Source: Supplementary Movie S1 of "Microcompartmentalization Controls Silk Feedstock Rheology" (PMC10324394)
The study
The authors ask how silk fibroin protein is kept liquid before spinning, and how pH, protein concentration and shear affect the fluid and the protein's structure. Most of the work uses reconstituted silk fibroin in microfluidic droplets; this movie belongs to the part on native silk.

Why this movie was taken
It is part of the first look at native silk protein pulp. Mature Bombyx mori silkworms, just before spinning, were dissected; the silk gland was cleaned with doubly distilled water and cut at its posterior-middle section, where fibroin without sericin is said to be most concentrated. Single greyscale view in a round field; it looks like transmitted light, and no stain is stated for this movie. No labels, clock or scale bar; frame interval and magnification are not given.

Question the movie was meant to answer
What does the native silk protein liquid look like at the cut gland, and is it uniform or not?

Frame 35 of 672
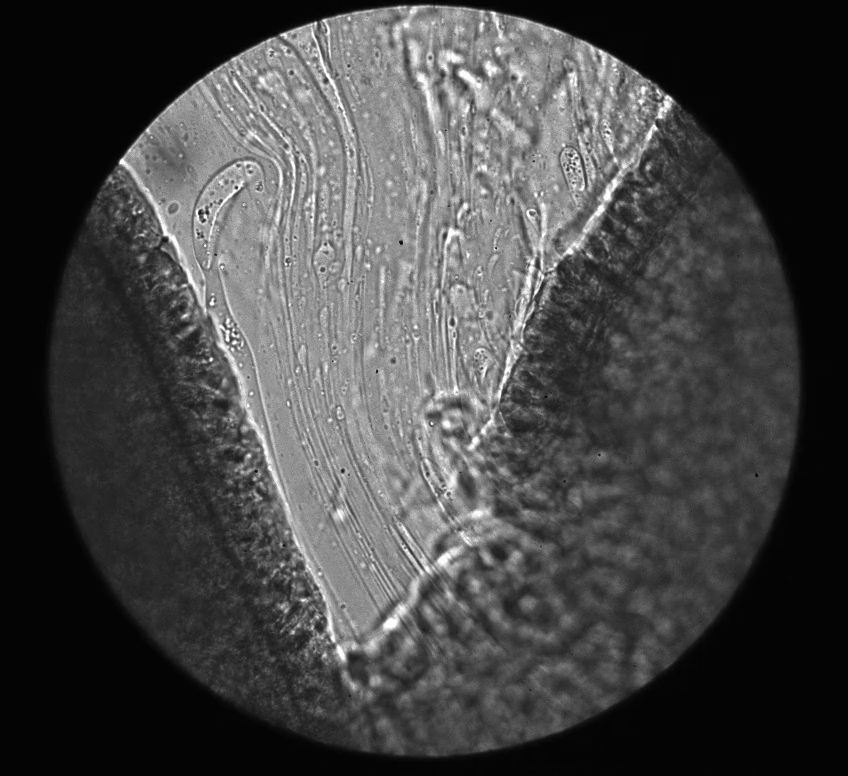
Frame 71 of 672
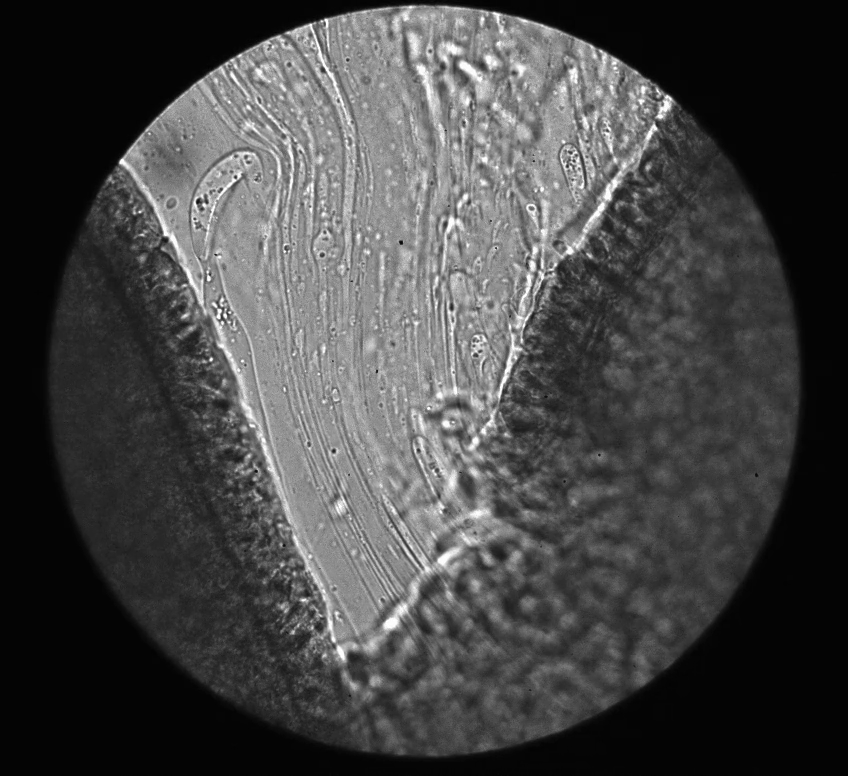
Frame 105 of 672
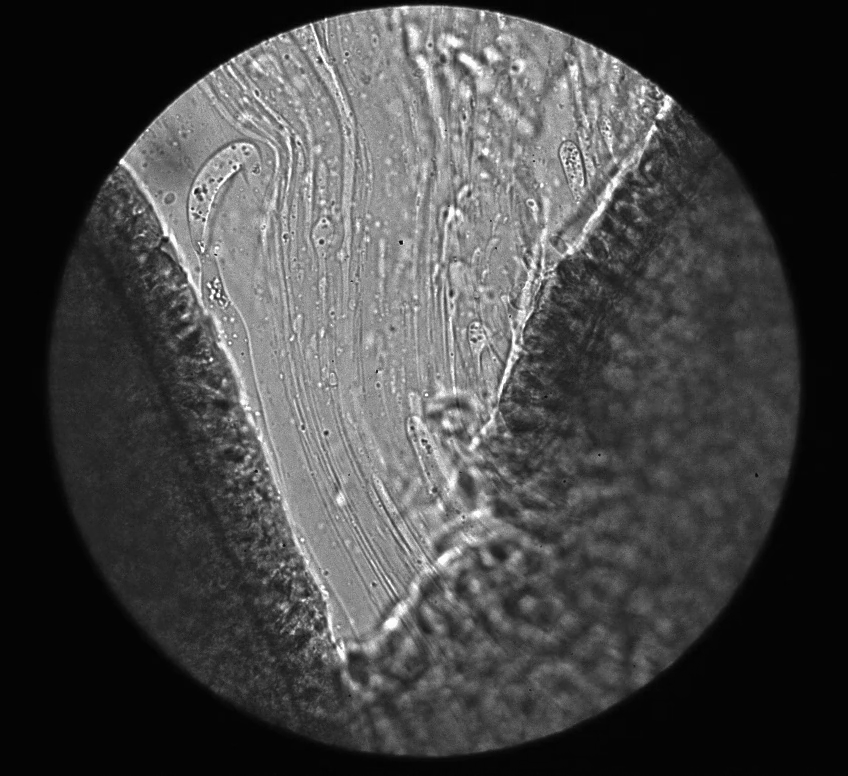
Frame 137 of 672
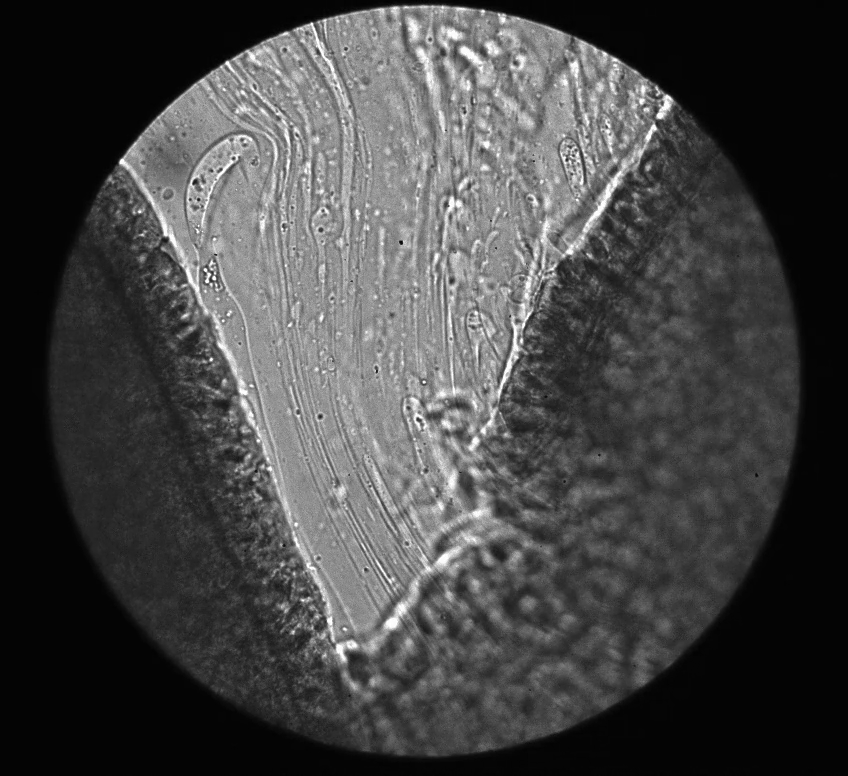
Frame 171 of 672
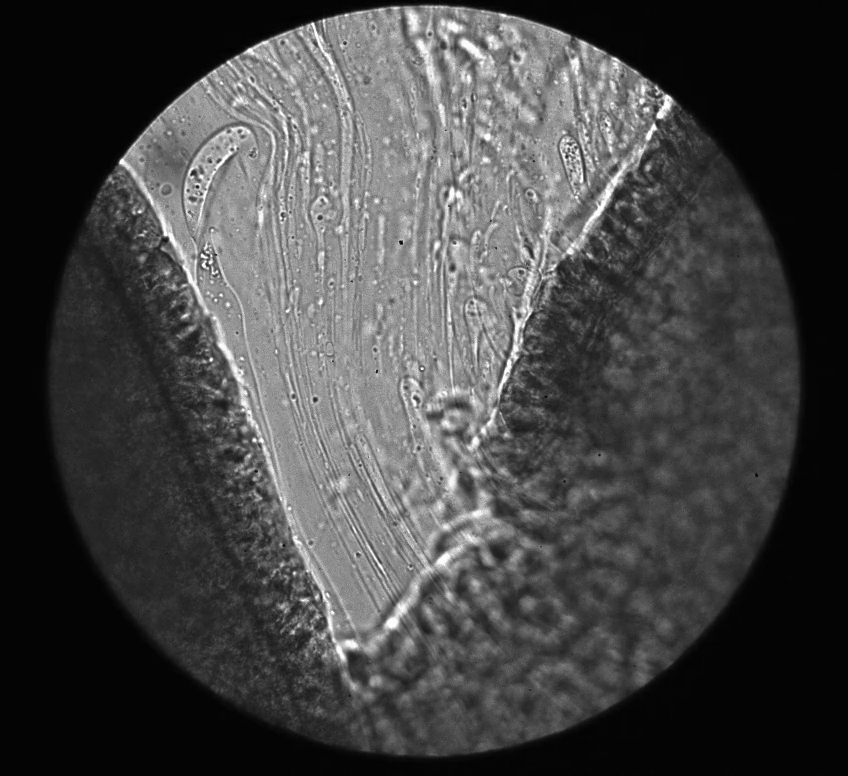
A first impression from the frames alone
Compartments that arrive packed with granules later look clear or homogeneous, while other granular bodies in the same field keep their grains. Seen: the small granular body is densely dotted around frames 58-77, has only a few bars or dots by 137-205, and is almost an empty striped arch by about 239-275. The body beside the tip shows several dark granules at 137-205, then becomes uniformly bright with one or two dots from about 269. The granule-filled arch is richly dotted at 517-594 and much less so by 651-671. The hooked body keeps its granules while in view, and the wall-side clusters stay countable. Inference: granules may dissolve, disperse, fuse or settle out inside some compartments after leaving the constriction. If they are condensed fibroin, this would be unpacking of a storage form. The notes report outlines persisting but not this loss of contents. The main alternative is that flow past the tissue tip carries these bodies through the focal plane.

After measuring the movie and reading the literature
Silk grains fade and crowd; dissolving not shown
In fluid flowing from a cut silkworm gland, three bodies come to show fewer separate grains, yet each still holds dark grains at the end, so they do not become empty; blur and crowding are the likeliest reasons, though the movie cannot prove it.

What could not be shown comes first. There is no z-stack or label, so whether the bodies leave the focal plane is untested. The statistical support I first used also failed: spots and rim width both drift with time, and once time is removed their correlation is -0.21, -0.41 and +0.05 in the three bodies.

The movie shows silk fluid streaming from the narrow end of a cut gland into a wider space, carrying bodies with dark grains. The first reader thought three of them arrive packed and later clear.

In 3 of 3 bodies fewer fine spots are resolved later, by about a third in A and B and a fifth in C. In 3 of 3, however, dark grains or blobs remain at the end, so none becomes empty or homogeneous. One late dot in B is fixed dust. Tracking seeds forward and back, 10 of 23 pass, ending on 9 separate points, one of which may be a droplet outside B. Thirteen fail: eight merge or hop and five dim, including two that began strong. So persistence is shown for some grains, not all.

Why do the bodies look emptier? Rims widen about twofold in all three while the walls and stage stay sharp and still, and head sharpness drops. Four of four tracked grain pairs draw together, such as 51 to 22 pixels in B, as expected where a stream slows and spreads. Mild artificial blur brings the spot counts of A and C near their later values. I therefore infer body-specific blur plus crowding, at about 70%.

Evidence against this stands beside it. The blur barely affects B's count and does not reproduce its rim. Neighbours of B and C stay sharp. The hooked body loses counted spots before its rim widens, and in the other native movie a spindle's count rises and falls at constant rim, though its main cluster keeps its contrast for 34 s. Fusion or fading of some grains is not excluded.

The source paper reports granulation and shows stills of both movies, without a time course in what I read. The nearest opened paper, PMC9772184, describes nanocompartments that come apart inside microcompartments, far smaller than these grains. Unpacking is thus a printed idea, and this movie does not demonstrate it. Low interest.

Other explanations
1) Grains touch and fuse: about 15%. For: fewer, coarser blobs in A and C; 8 of 23 tracks merge or hop. Against: spacing shrinks at the same time, so overlap alone can give bars; no resolved fusion event was seen.
2) Some grains dissolve or lose contrast: about 10%. For: 5 of 23 seeds end dim, including two strong ones (A 40 to 20, B apex dot 45 to 20), and the time-removed test does not tie loss to blur. Against: other grains of the same body persist; the B tail grain dips and recovers (19 at 347, 28 at 419).
3) Grains drain into the tail or out: about 5%. Against: the pairs in B and C show rear grains approaching the cap; faint grains untested.
4) Stage refocus or drift: excluded. Dust adds one false dot in B.

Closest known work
Nearest opened: PMC9772184 (Eliaz 2022, same group; passages). Nanocompartments of 20-200 nm form inside microcompartments, disassemble and reassemble with concentration, and disintegrate below pH 7. Same: smaller assemblies inside silk compartments that can come apart. Differs: nanoscale, solution tests; its two supplementary movies were not viewed.
PMC10324394 (source, passages and figures opened): granular native compartments, static.
PMC5524934 and PMC10880417: search abstracts only, not opened.
Left as new: nothing established; only an unproved fall in resolved grains in 3 bodies of one movie.

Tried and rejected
Raw spot-rim correlation as proof of defocus: rejected, since it vanishes or weakens when time is removed. Gaussian blur as a full model: fails for B and for the rim in B and C. Spot counts as absolute numbers: background gives hits. Hooked body and spindle as clean controls: counts change with rim steady, although grains stay visible. First automatic tracker: null end contrast was high, so a two-way test replaced it. Stage drift or refocus: none. Rim of B before frame 140: invalid, tissue tip overlaps.

